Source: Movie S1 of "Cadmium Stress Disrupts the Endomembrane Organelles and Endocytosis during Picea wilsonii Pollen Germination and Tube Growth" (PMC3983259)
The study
The authors germinate pollen of this gymnosperm in liquid medium with or without cadmium nitrate, measure germination and tube growth and shape, and use fluorescent dyes with live confocal microscopy to examine endocytosis and the endomembrane organelles.

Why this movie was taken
It is the untreated reference for the organelle staining. It shows one living control pollen tube (no cadmium) stained with ER-Tracker Green (50 µM, 10 min), a dye used here to look at the endoplasmic reticulum and related endomembrane organelles. Brighter grey means more dye signal. Single panel, single channel (488 nm excitation), Zeiss 5 Live laser scanning confocal; the rounded tip of the tube points down. About one frame per second, 60 frames, so roughly one minute; the file plays at about 20 frames per second. No clock or scale bar is printed in the frames.

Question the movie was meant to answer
How are the ER-Tracker-labelled structures arranged in a normal growing pollen tube, and do they move, and if so how?

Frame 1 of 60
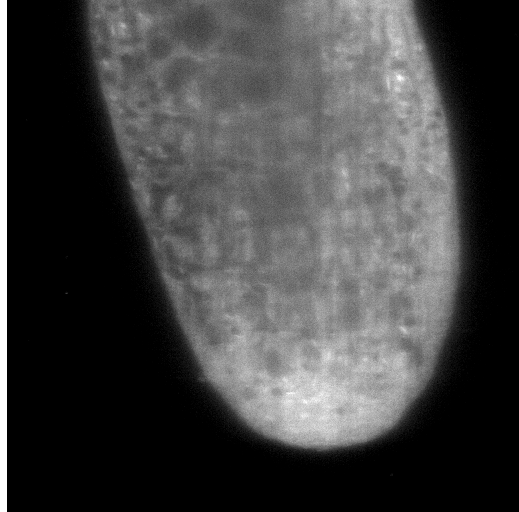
The tip of a spruce pollen tube, a single cell, would normally extend by adding membrane and wall material at its apical dome. The endoplasmic reticulum (ER) supports that work by making lipids and secretory proteins and storing calcium, while actin filaments carry ER and other organelles toward and away from the tip. In other conifer pollen tubes, streaming often runs forward through the core and back along the periphery, opposite to the usual flowering-plant pattern. With no cadmium present, this tube sets the baseline for where the stained membranes sit and whether they travel.

In this optical section, the tube has a smooth, rounded apex and concentrates ER-Tracker signal in the dome, suggesting that endomembranes are dense there. Behind it, the cytoplasm becomes a mottled mesh, with bright patches near the flanks and a dimmer core farther back. The rounded dark bodies exclude the dye; they are probably vacuoles, starch-containing plastids or lipid bodies, and a few lie close to the apex, so large organelles are not completely kept out. The dye may also mark membranes other than ER. The intact outline and orderly gradient suggest a healthy cell, but one frame cannot establish growth or streaming.

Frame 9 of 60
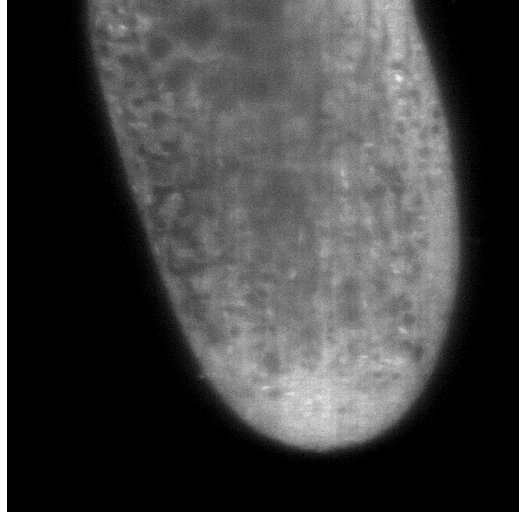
The endomembranes are rearranging locally over about eight seconds while the tube keeps its overall layout. Within the dome and at its base, small, strongly stained elements change from one second to the next, and short streaks become clearer along the shoulder where the dome meets the mottled cytoplasm. A compact stained body also appears in the dim core, creeping slightly tipward as it brightens. These elements may be ER sheets or tubules, or other stained organelles, being remodelled or moved along actin by myosin; some may simply enter and leave the thin optical section.

The larger dye-excluding bodies barely move, and the brightest patch on one flank stays put. The core mesh nevertheless creeps tipward on average, by well under 1% of the tube's width, while the rear of the smoother flank shows a weaker rearward tendency. That opposition would suit slow fountain streaming, though the shifts are small and patchy. The dome remains rich in stained membrane, but its edge shifts too little to demonstrate growth.

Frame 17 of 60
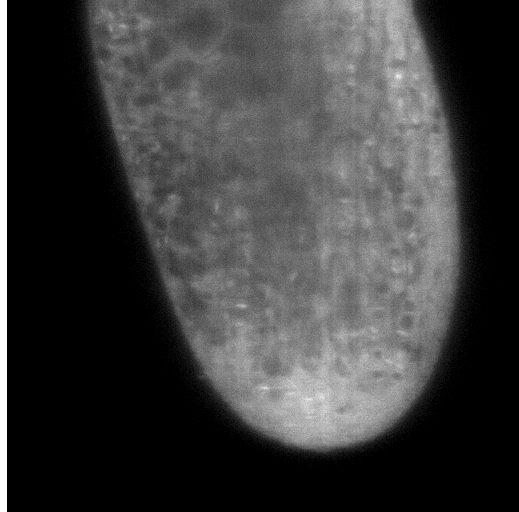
The endomembranes keep remodelling in place, while many larger landmarks stay anchored. Over about eight seconds, stained membrane becomes clearer around some of the dye-excluding bodies: a partial rim outlines one near the shoulder, and another shows around a large rounded body farther back. This could be ER wrapping these organelles or their own stained boundary membrane, though a slight change in depth within the optical section would look similar.

Short streaks behave differently. One at the base of the dome holds its position throughout, and another appears behind it about halfway through and then persists nearby, but a third, beside the core, lengthens and slides tipward over the last few seconds. The core mesh as a whole keeps creeping tipward, again by less than 1% of the tube's width. Such a mix would fit myosin-driven movement within an ER network held at contact points, but actin is not labelled here. The apex does not measurably advance, as expected over so short a time: cultured Picea meyeri tubes grow only about 6 µm per hour [PMC11722819].

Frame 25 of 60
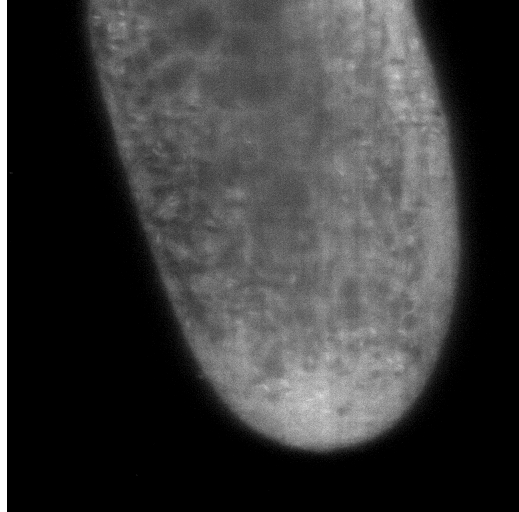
The endomembranes near the tip keep turning over on a scale of seconds, while the core mesh continues a slight tipward creep. The streak that had appeared behind the base of the dome is lost within about two or three seconds, so its hold was brief. The one at the dome base dims more gradually, leaving a fainter, broken trace in the same place. Neither is seen travelling away, so these elements probably reshape, disperse or slip out of the thin optical section. Dye signal has also fallen by about an eighth across the whole tube since the start, probably through bleaching, so only losses relative to the surroundings count as remodelling.

The brightest flank patch, which I had described as staying put, weakens even relative to its surroundings into a cluster of smaller patches, so its membranes are less fixed than they seemed. The rim around the large body farther back also fades, which a small change in depth could explain. The small dark body in the dome and the elongated one behind it hold their positions, so the creep does not carry everything along. The membrane-rich dome persists, with no measurable tip advance.

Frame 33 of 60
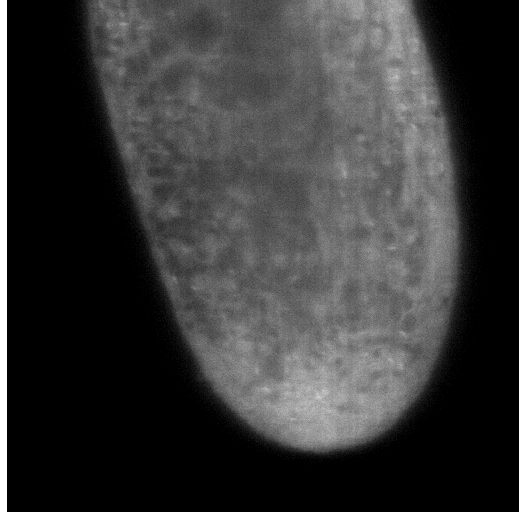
The ER-Tracker-labelled membranes near the dome are joining up as well as breaking apart. Over the first few seconds, a row of separate patches along one shoulder becomes a more continuous strand lying across the tube, and it holds that line to the end. ER elements may be fusing or aligning along a support there, probably actin, although a sheet tilting into the optical section would look similar. Further back, a short streak beside the core brightens in place.

The compact stained body in the core persists through the interval in nearly the same place, though it looks weaker by the end, as textures along the opposite flank also change. Toward the rear of the smoother flank, the mesh now creeps away from the tip more clearly, while the core still creeps weakly toward it, a slow, patchy version of the fountain direction reported for conifer tubes [PMC8309077]. On that flank, nearer the tip, a small dye-excluding spot appears against the cell edge. The small dark body in the dome blurs, whereas the elongated one behind it remains. The tip stays membrane-rich and does not measurably advance.

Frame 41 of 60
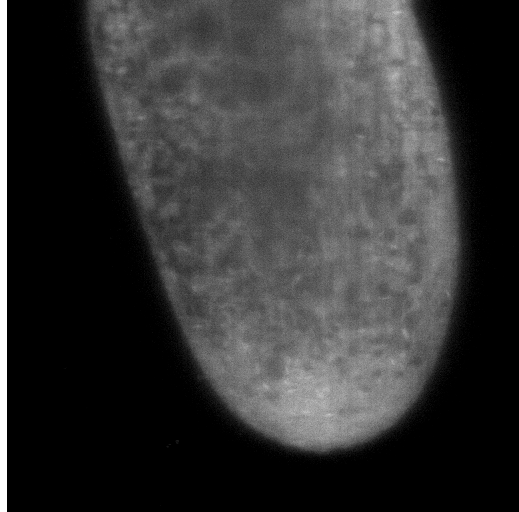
The ER-Tracker-labelled membranes are now holding some local arrangements for many seconds while remodelling others. The strand across the shoulder keeps its line throughout, although it looks patchier by the end, and a short element at its flank-side end becomes more distinct. That persistence favours a lasting structural support, such as actin or contacts with neighbouring organelles, over a membrane drifting briefly through the section, but the label cannot identify it.

Just behind the strand, a short streak appears within about three seconds and stays in place, while another further back persists from the start. In the core, the compact stained body sends out a thin, curved tail for a few seconds, then shortens again into an oblique streak at the same site. This could be an ER tubule extending and retracting, or a bent element tilting through the focal plane. Net tipward creep in the core has weakened, while the smoother flank still tends rearward. The elongated dark body behind the dome keeps its place but loses contrast and looks shorter, so it may be leaving the section. The tip does not measurably advance.

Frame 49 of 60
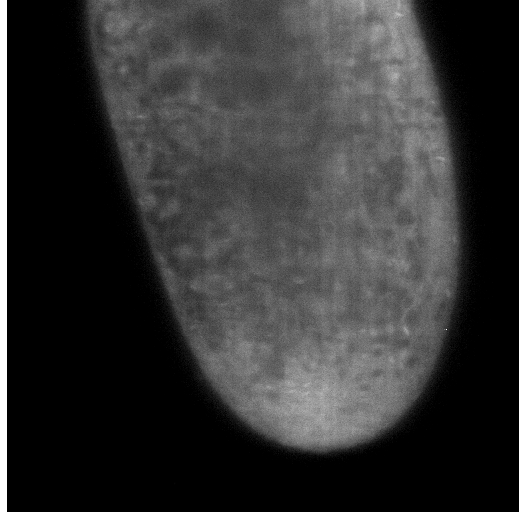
The ER-Tracker-labelled membranes keep changing shape around stable points. The oblique stained streak in the core stays near its site but turns nearly crosswise over about eight seconds, becoming short and compact. A tubule pivoting on a contact point, or being pulled by myosin along unlabelled actin, could do this. Around it, tipward creep in the core is now weak and inconsistent, whereas the mesh along the smoother flank still creeps rearward, including near the shoulder.

At the shoulder, the bright element at the strand's flank-side end persists, and the thin membrane curving partly around a rounded dye-excluding body behind it is clear again. This may be ER curving around an organelle, or that organelle's own boundary membrane. The strand breaks into a row of separate beads along the same line, so the line outlasts the continuous membrane. A dye-excluding area grows against the cell edge on this flank, probably an organelle moving into the section or up to the cortex. Rims also sharpen around rounded bodies along the rear of the opposite flank, so a small focal change may contribute. The elongated dark body is now hard to distinguish, unlike the rounded one at the dome base. The tip holds position.

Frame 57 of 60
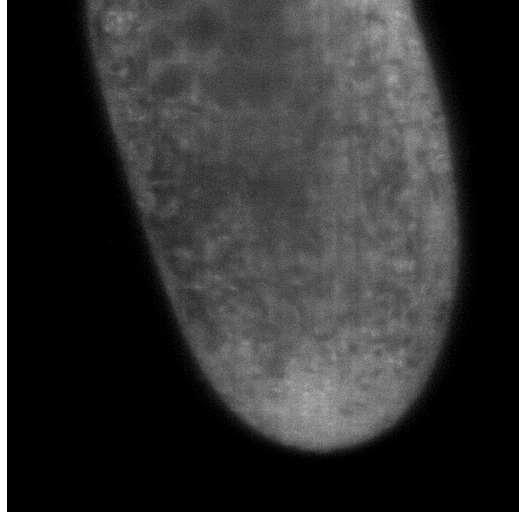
The ER-Tracker-labelled membranes continue local remodelling, with little consistent net movement in this interval. At the shoulder, the bright element at the strand's flank-side end weakens over about four seconds, and the curved membrane behind it becomes less distinct, so that contact around the dye-excluding body was brief or has left the section. Meanwhile, short stained elements emerge slightly nearer the tip, and a patch farther back on the same flank brightens in place. The crosswise streak in the core fades within about four seconds, then partly recovers at the same site, and fine streaks sharpen near the opposite flank late on.

Gains and losses at separate sites fit ER tubules and sheets reshaping, probably by actin and myosin, better than a purely uniform focal shift. Against the cell edge on the shoulder's flank, the dye-excluding area resolves into a close pair of small bodies, so organelles can lie right at the cortex. The elongated dark body is no longer distinct, but the rounded one at the dome base stays put. The dome remains membrane-rich without measurable advance. Carriers too fast to follow at one frame per second remain possible.

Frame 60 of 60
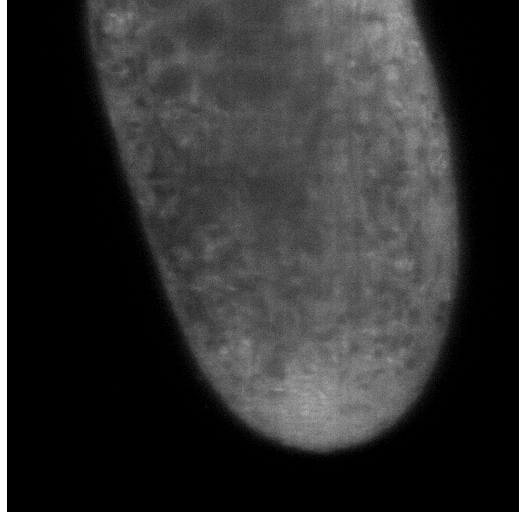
The endomembranes keep remodelling locally to the end, now including the dome itself. Within about one second, a short streak sharpens at the dome's edge, with a faint, curved thread reaching from its side into the dome. The streak then stays nearly in place, while the thread becomes harder to follow. Probably an ER tubule or sheet edge has formed, aligned or entered the section there; such sudden clarity fits either reading. Nearby, small patches at the dome base brighten in place, whereas the fine streaks that had sharpened near that flank mostly fade. The patch on the other flank persists, and the tip does not measurably advance.

Over the minute, this control tube keeps a membrane-rich dome and a mottled mesh behind it. Some elements last seconds, but the stained body in the core lasts nearly the whole minute and creeps tipward by about 3% of the tube's width, while features toward the rear of the smoother flank creep backward by a similar amount. The opposite flank shows no net movement. This slow, one-sided pattern fits the conifer fountain direction [PMC8309077] but is far from brisk streaming. Actin and myosin could drive it, but neither is shown, and the dye alone cannot prove every element is ER.

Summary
A pollen tube normally extends by delivering membrane and wall material to its tip, supported by the ER and actin-based transport. This untreated spruce tube keeps a steady layout for about a minute: ER-Tracker-labelled membranes are dense in the dome, with a mottled mesh and a dimmer core behind. Within that layout, small elements change every few seconds. Partial rims show around dye-excluding bodies at about 16 s. Patches on one shoulder join into a strand across the tube between about 24 and 32 s, which breaks into a row of beads by 48 s. A stained body in the core persists from about 4 s to the end, sending out a brief tail and then turning crosswise between about 40 and 48 s. Beneath this turnover lies a slow, patchy drift: toward the tip in the core, mostly in the first half, and away from it toward the rear of the smoother flank. Visible features shift about 3% of the tube's width over the minute. Overall dye signal falls by about 28%, probably through bleaching. ER reshaping on actin probably explains much of the local change, but focal drift and organelles crossing the thin section also contribute. The tip does not measurably advance.

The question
Arrangement is clear: stained membranes are densest in the dome and form a mesh behind it, around dye-excluding bodies (frames 1, 17 and 60). They do move, in two ways. Locally, elements appear, fade, align and pivot (frames 17, 25–33 and 41–49). On top of this, there is a weak net drift, tipward in the core and rearward toward the rear of the smoother flank, with no net movement on the other flank. The direction matches the fountain pattern reported for conifer tubes, forward along the axis and back along the periphery [PMC8309077], but it is slow and one-sided here, and many large bodies do not join it. The fixed outline argues against the whole tube shifting, though tilted structures moving through focus could add to it. Carriers faster than one frame per second can resolve are not excluded. Growth is not demonstrated, and the dye alone does not prove that every element is ER.

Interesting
1. The dye-excluding bodies differ in stability: the rounded one at the dome base and large ones farther back persist through frame 60 while nearby membranes change, but the elongated one behind the dome loses contrast after about 32 s and is indistinct by about 50 s. On the smoother flank, a pair becomes clear against the cell edge (frames 29–57). Some may be tethered or caught in the actin mesh while others cross the section. The persistence is fairly certain, the cause is not. Test with vacuole, plastid and lipid markers, plus latrunculin B.

2. Partial rims around these bodies come and go (frames 17 and 49). They could be transient ER–organelle contacts. Confidence is low, because focal change or the body's own membrane would look similar. Test with rapid z-stacks and a second label for ER or the organelle's membrane.

3. The two flanks differ: one has a smoother, brighter edge and shows rearward drift, while the other is mottled to its margin and shows none (frames 1–60). The returning stream may be unevenly distributed around the tube. The difference in texture is clear and the difference in drift moderate, but a tilted section could produce both. Test with faster three-dimensional imaging and growth tracking over tens of minutes.

